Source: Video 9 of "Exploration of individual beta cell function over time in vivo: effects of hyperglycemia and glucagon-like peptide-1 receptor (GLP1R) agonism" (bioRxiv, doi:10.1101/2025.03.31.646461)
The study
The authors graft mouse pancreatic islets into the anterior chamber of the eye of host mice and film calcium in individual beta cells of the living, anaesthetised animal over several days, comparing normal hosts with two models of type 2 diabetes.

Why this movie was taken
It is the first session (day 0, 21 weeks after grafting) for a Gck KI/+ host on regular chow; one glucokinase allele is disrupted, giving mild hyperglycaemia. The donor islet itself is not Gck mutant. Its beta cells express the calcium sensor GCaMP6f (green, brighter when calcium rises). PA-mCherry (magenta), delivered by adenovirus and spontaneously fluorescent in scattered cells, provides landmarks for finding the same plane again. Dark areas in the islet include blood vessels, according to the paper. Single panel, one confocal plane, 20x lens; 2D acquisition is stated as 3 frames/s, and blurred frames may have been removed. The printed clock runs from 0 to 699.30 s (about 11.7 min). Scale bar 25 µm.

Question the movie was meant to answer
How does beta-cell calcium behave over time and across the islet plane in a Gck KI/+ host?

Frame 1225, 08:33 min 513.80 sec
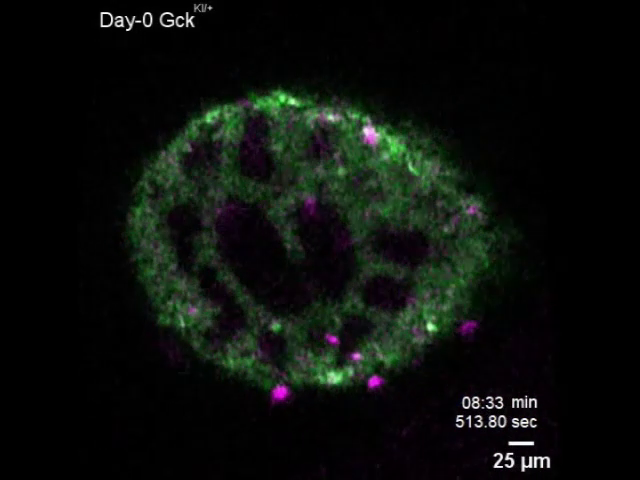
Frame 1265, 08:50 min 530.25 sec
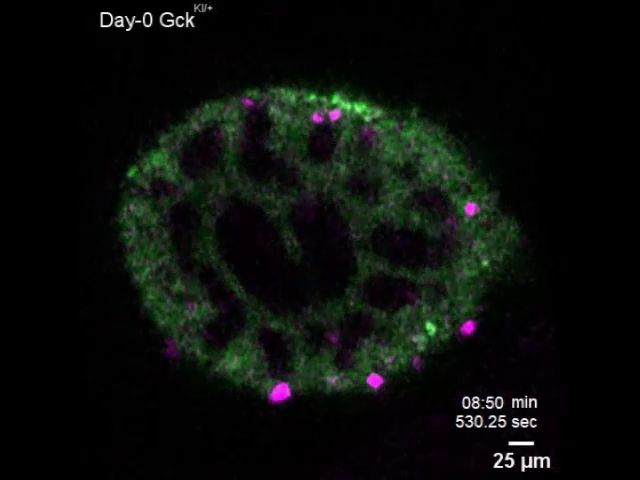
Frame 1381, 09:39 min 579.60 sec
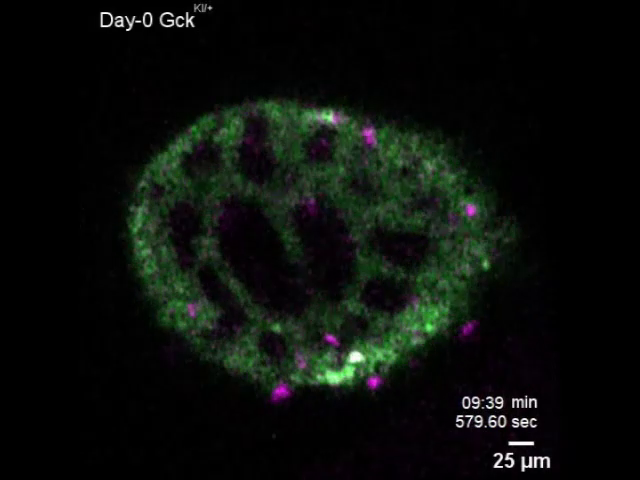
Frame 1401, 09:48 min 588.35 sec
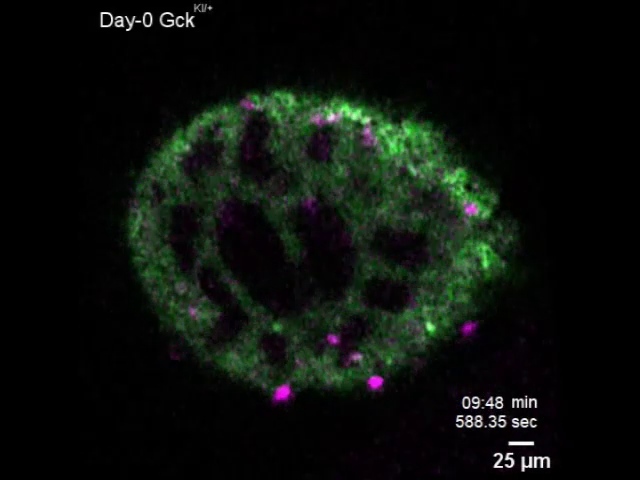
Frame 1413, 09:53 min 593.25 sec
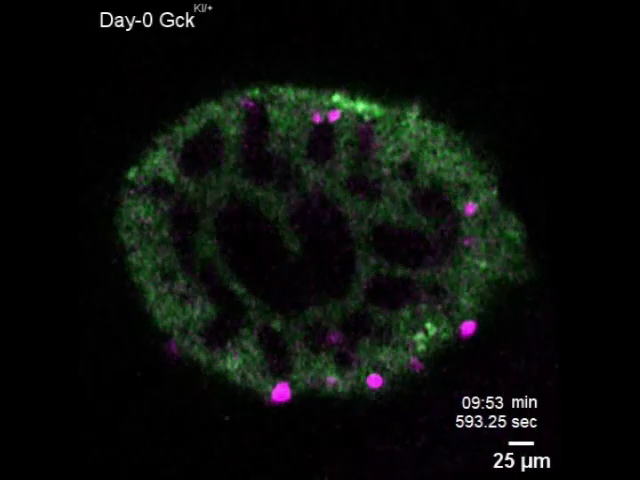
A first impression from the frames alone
Wide calcium rises run around an outer shell and do not clearly recruit the core. Seen: in the rises near 513, 575 and 630 s, GCaMP6f brightens along long stretches of rim and in places some tens of µm into the mantle, while interior cords stay near baseline. Established: beta cells are coupled by connexin 36, so strong rises often cross the islet. Inference: the shell may be more excitable or better coupled, the large internal spaces may break the coupling path to the core, or shell and core may see different glucose, oxygen or adenoviral exposure. The slight inner brightening near 643 s is too weak, and too similar in both channels, to count as core recruitment. Poorer detection of signal in thin inner cords is not excluded.

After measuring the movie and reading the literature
Calcium rises stay in the islet's outer layer
In one mouse islet grafted into a mildly diabetic host, all 7 calcium rises measured fade before reaching the centre, which the paper already describes as waves that fail to cross the islet; what appears to be the same islet responds to its centre a week later under exendin-4.

What is missing comes first: nothing here measures coupling, voltage, local glucose or K-ATP block, so the cause of the pattern is untested. It concerns one islet.

Beta cells are electrically coupled, and strong calcium rises usually sweep through an islet. In this graft in a Gck KI/+ host they fade inward. The widest rises coincide with a focus change that brightens the interior in both channels, so I compared each rise with quiet frames of the same plane. The core-to-shell ratio was 0.39 or less in 7 of 7 rises. At 638 s the rise was 35-47 % in the outer 20 µm, 22 % at 46-60 µm and 8 % beyond 80 µm; quiet epochs in similar planes gave no rim rise. The core is not wholly silent: 2 of 7 rises exceed its 97.5 % null, 1 of 7 its null maximum, and 3 of 7 recruit the 40-60 µm layer. The 'shell' is thus a graded falloff, and its onsets are multifocal rather than one front circling the rim.

The pattern recurs, smaller, on day 1; day 7 could not be tested. In the normal host the core follows in 8 of 10 rises, but the first and last are rim-dominated, so partial spread is not confined to the Gck host. Under exendin-4 on day 8, apparently in the same islet, the core follows in 6 of 6 rises, with far more signal in cords than haze in lumens. This argues against dead or undetectable core tissue. It does not show that conduction was restored, since the drug may excite the core directly. An amplitude-matched check favours core recruitment under exendin-4 (weak-rim frames: core 1.02), yet 14 of 89 frames had a quiet core, and the WT version was uninformative. I therefore give failed spread into a competent interior 65 %, without choosing between low excitability and low coupling.

The authors state the essential finding for this video: waves 'failed to be transmitted towards the rest of the islet', with Fig. 2K-N and the rescue in Fig. 3I-L. SFig. 2 shows no significant day-0 difference in amplitude or AUC between Gck and control groups. Reduced wave coverage is also known from PMC11177084. What remains new is a depth profile and a caution that focus drift makes interior cords brighten together. A possible 9 s lag behind graft movement failed on day 1.

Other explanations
1) Focal-plane change: explains most raw core brightening, but quiet epochs in similar planes show no rim rise. As sole cause 3 %; as contributor to apparent core change, near certain.
2) Core cannot respond, or thin cords hide it: exendin-4 raises interior cords in 6 of 6 rises, and null scatter (-2.6 to +7 %) would reveal a core rise equal to the shell's. Against this exclusion: it relies on another day and probable identity. 7 %.
3) Vascular spaces permanently cut the path: the spaces remain while the core activates, but exendin-4 may excite the core directly, so conduction itself was not tested. 10-15 %.
4) Different glucose, oxygen, nerve supply, aqueous humour or virus exposure between layers: virus reaches mostly the outer 1-2 cells, yet 8 of 10 WT rises recruit the core with the same virus. Otherwise untested. 10-15 %.
5) Several 3D foci cut by one plane: fits the multifocal onsets, cannot be excluded in 2D, and is compatible with the best explanation.

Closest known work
Nearest: the source preprint (10.1101/2025.03.31.646461, also PMC11996457; opened by DOI). Same islet and same claim. Left as new: only a plane-controlled depth profile and the focus caution.
PMC11177084 (opened, passages): Gcgr-null beta-cell islets in vitro have waves covering less of the section; reporter islets in the eyes of obese mice show a tendency the same way; KCl evokes a pan-islet response in vitro. Same failure of spread; different cause, no rim-core profile in the passages read.
PMC11820133 (opened, passages): isolated islets in 3D; waves begin and end at the periphery and central cells are the most synchronised, so the core is recruited, unlike here.
PMC5040430, PMC8118513 (not opened, search openings only): inexcitable coupled cells can suppress an islet; leads only.

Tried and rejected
Fixed-mask traces gave negative rim-core correlations on days 0, 1, 7 (-0.87, -0.84, -0.79): rejected as focus artefact. Red as calcium-free reference: rejected, it rises with green at the rim, consistent with bleed-through. First plane-matching run returned nothing. First day-8 segmentation unstable, replaced by a template limited to similar planes. Day-7 matching failed. Motion trigger failed on day 1. Weak-rim comparison in WT uninformative. Saturation negligible.

